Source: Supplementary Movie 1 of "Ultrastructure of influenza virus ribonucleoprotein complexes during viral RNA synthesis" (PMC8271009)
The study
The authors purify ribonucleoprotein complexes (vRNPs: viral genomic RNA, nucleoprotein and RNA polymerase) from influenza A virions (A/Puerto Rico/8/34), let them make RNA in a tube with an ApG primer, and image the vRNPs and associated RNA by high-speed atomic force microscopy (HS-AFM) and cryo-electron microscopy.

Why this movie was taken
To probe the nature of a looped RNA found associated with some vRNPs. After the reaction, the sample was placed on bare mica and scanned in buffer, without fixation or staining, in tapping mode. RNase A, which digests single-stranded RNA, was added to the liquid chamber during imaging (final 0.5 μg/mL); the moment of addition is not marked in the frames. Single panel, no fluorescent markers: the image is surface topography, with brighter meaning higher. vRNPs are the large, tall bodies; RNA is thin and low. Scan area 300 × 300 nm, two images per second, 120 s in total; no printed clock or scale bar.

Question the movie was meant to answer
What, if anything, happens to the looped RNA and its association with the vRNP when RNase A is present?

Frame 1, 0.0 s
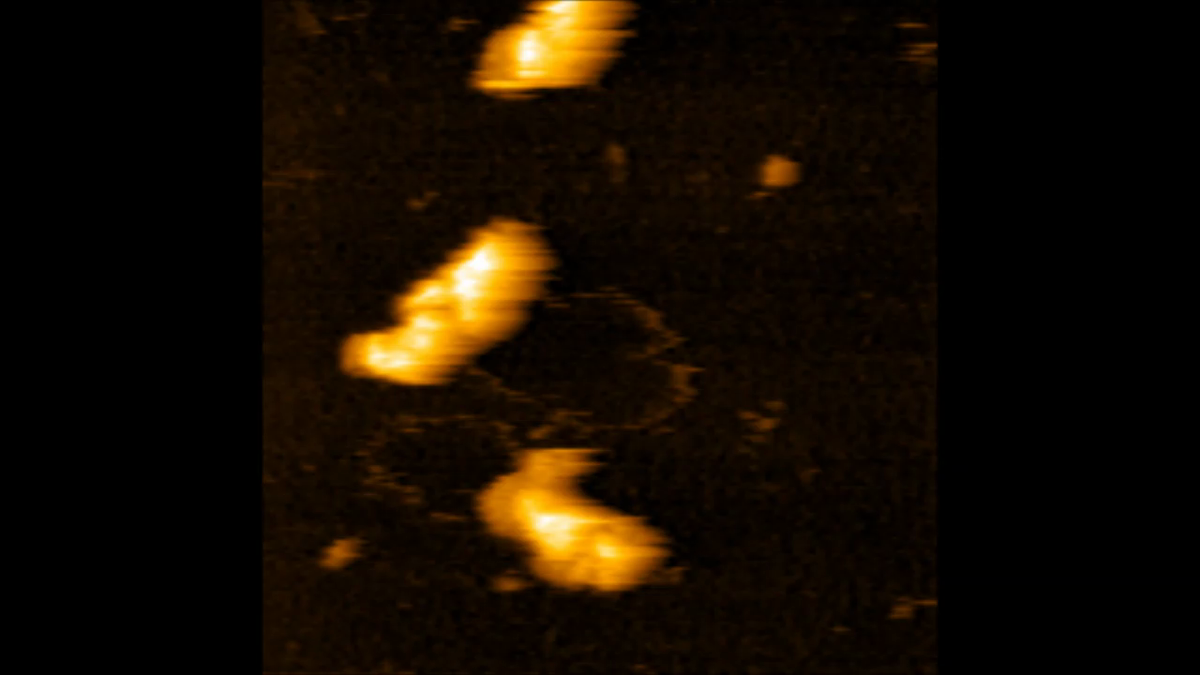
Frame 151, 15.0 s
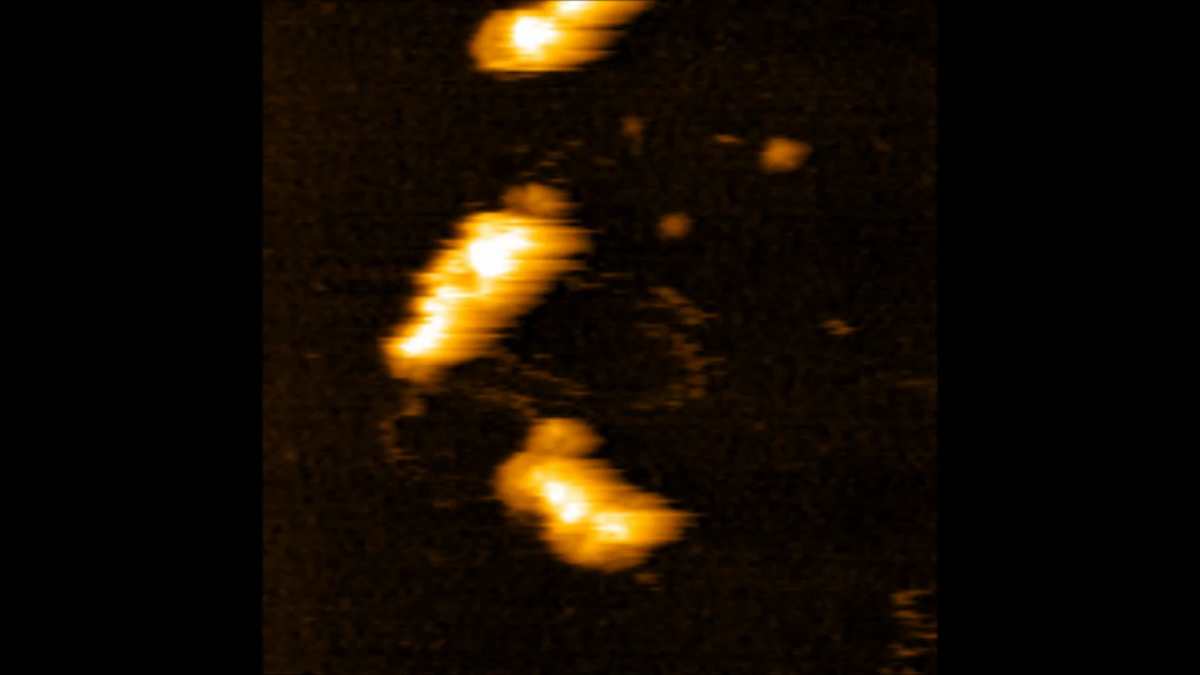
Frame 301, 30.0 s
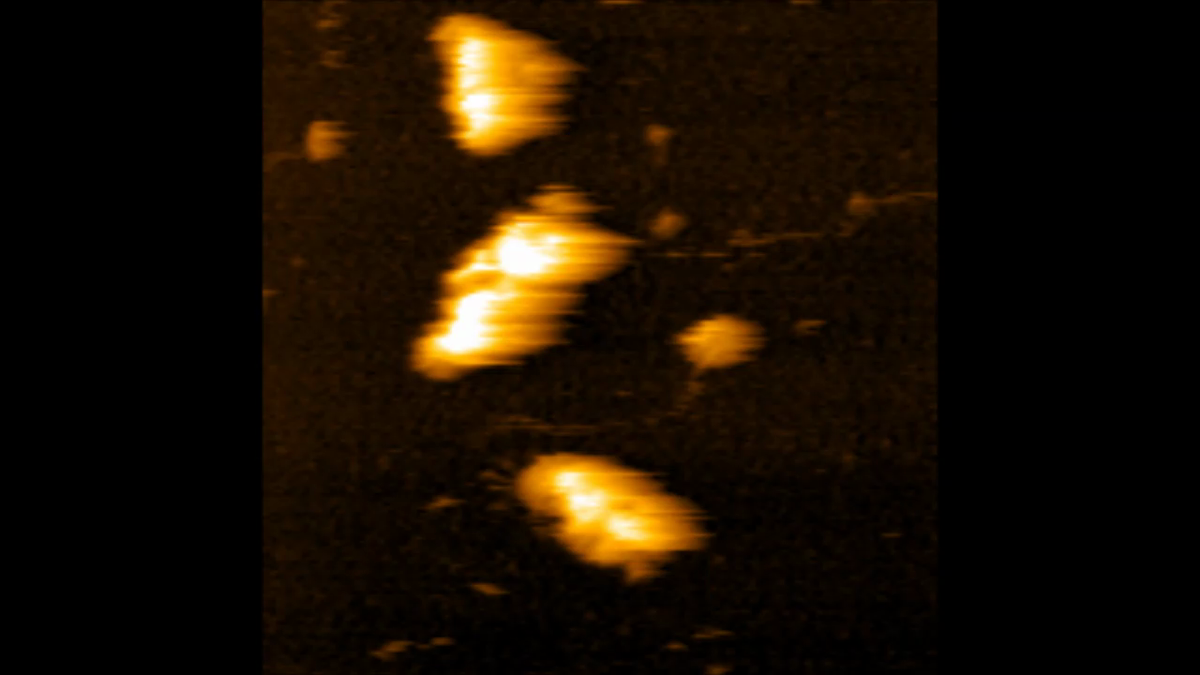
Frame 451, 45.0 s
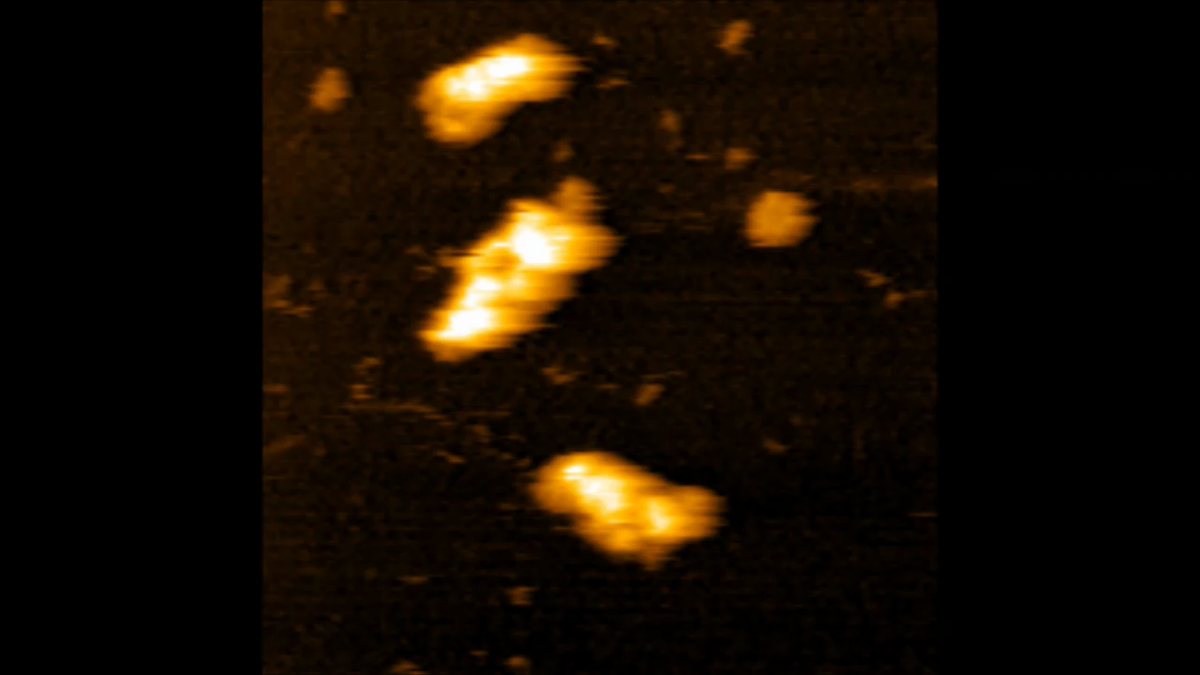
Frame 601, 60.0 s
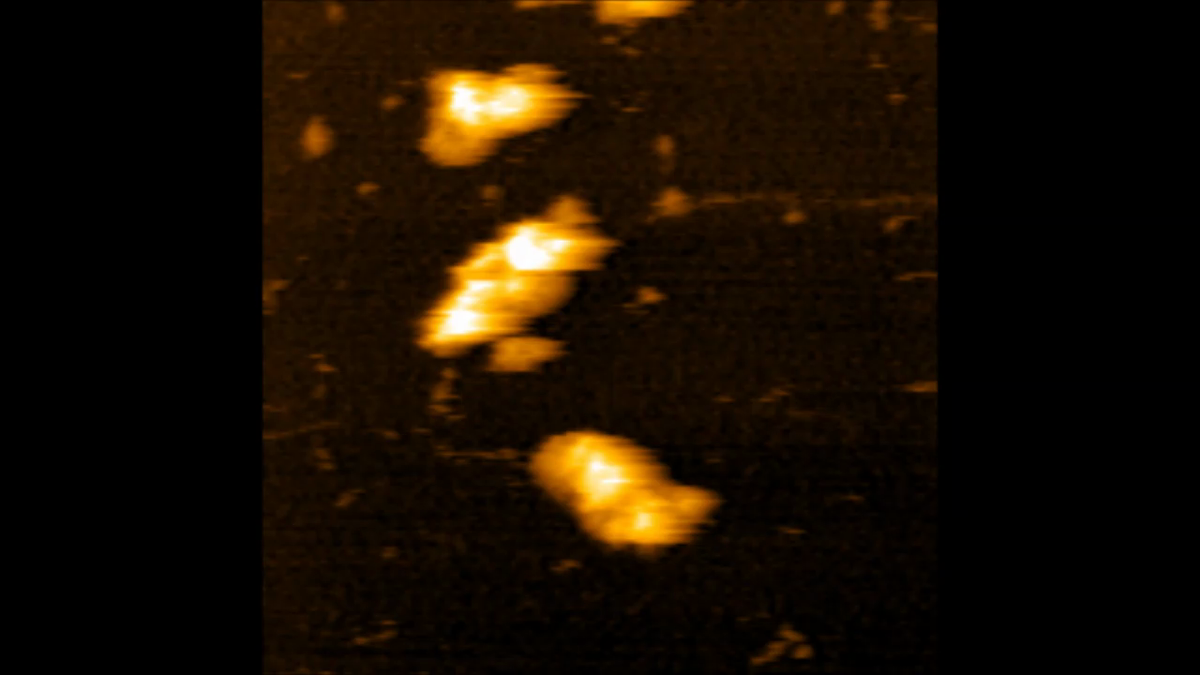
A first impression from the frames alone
The loop opens in one step into a stretched strand held at one end. Seen: a closed arc recovers its path repeatedly to 19.5 s, then is replaced by 21.0 s by one long strand running from the rod's upper flank past the scan edge. It never closes again and is not progressively lost. Inference: one anchor failed or one site was cut, while the other anchor held. A single cut in a short single-stranded stretch of an otherwise protected loop would look like this. So would release of one end, or tip damage, since the neighbouring vRNP lost its knob to the tip about 1.5 s earlier.

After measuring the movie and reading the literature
Viral RNA loop springs open at one end
In a movie where an enzyme that cuts single-stranded RNA was added, a loop of RNA on one flu virus particle changed within about a second into a long strand still attached to the particle, an outcome the source paper itself reports.

What could not be tested comes first. No movie here follows a looped RNA without enzyme at the same force, and the moment of RNase A addition is unmarked. The cause of the event is therefore inferred.

The event itself is real, and it is one event on one loop. In frames 61-202 the arc stands above displaced control paths in 27 of 29 scans. It is last seen at 20.1 s, disordered at 20.7 s, and at 21.0 s replaced by a strand from the rod's upper flank running past the right edge. That is one or two scans, so 'one step' is slightly too strong. I looked at all 199 scans from frame 211 on and saw the former closed loop in none. The automatic arc signal is weaker evidence: it still passes threshold in 18 of 44 scans up to frame 430, where the neighbour's tethered globule crosses the path.

The RNA is not shortened: about 182 nm as a loop, 175-206 nm as a strand, traced by hand. This favours failure at or near one attachment. Against a simple version, from about 77 s a second strand or fork appears, sometimes leaving the rod's lower flank, and more RNA is visible than one loop supplies. I have no explanation for it and have lowered end release to 75%.

The neighbouring vRNP loses its knob at a scan-line streak at 18.0 s; its tethered strand is freed and straight by 36.0 s. The RNase III movie differs: the loop breaks at a bound particle and shortens.

RNase A cutting a single-stranded joint is the authors' reading, which they say was frequent over at least five experiments; I give it 55% here. Tip force gets 30%. Both freed strands lie along the fast-scan axis, and Fig. 6a seems to show a loop opening under raised force with no enzyme mentioned. Yet only 3 of 241 scans carry a streak, none at the event.

The finding is in the paper. The Results describe one-ended detachment and straightening without digestion, and Fig. 4a shows this field with arrows at both detachment sites, followed to 240.5 s. Supplementary Fig. 7 adds no loop data. The nearest other paper I opened, PMC12548412, uses RNase III and raised force, not this release. Left as new are small details: timing, length, knob loss, and the unexplained late strand. Looped vRNPs scanned at equal force with no enzyme and with inactive RNase A would decide the cause.

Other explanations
(1) Tip force freed an end without a cut: about 30%. For: knob loss with a streak at 18.0 s; both freed strands (2 of 2) lie along the horizontal, which is the fast-scan axis judging by horizontal streaks and longer noise correlation along x (0.47 versus 0.25 at 12 px). In Fig. 6a the looped vRNP, under raised force with no enzyme mentioned, seems to lose its closed loop between the 41 and 45 pN panels. Against: only 3 of 241 scans carry a detected streak (f181, f262, f283), none at f202-211; the knob belonged to the neighbour and the central arc was seen after it. (2) Spontaneous release: about 10%, cannot be separated. (3) Cut within the arc leaving two arms: about 5%; 0 second arm was recognised at f211-217, but the late lower-flank strand keeps it open. (4) Splice or display artefact: neighbours are continuous through f202-217.

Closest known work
PMC8271009 (opened, source): same event and reading. Left as new: timing to 1-2 scans, the length comparison, knob loss before it, and the late second strand. PMC12548412 (opened, passages): same group, RNase III digestion of looped dsRNA from infected cells and NS1 removed by raised force; no RNase A one-ended release in the passages read. PMC3630113 (opened, passages): AFM of RNase V1 fragmenting siRNA; no loops or vRNPs. PMC5681550 (not opened, abstract only): HS-AFM of Cas9 cutting DNA.

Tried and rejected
Arc signal alone rejected as proof of loss: it still passes threshold in 18 of 44 scans from f211 to f430. The first streak count crashed; rerun, it finds 3 of 241 scans. A figure clock at twice the movie's was tested by matching panels and rejected. Movies 3 and 4 rejected as enzyme-free controls. Literature searches gave no closer case.

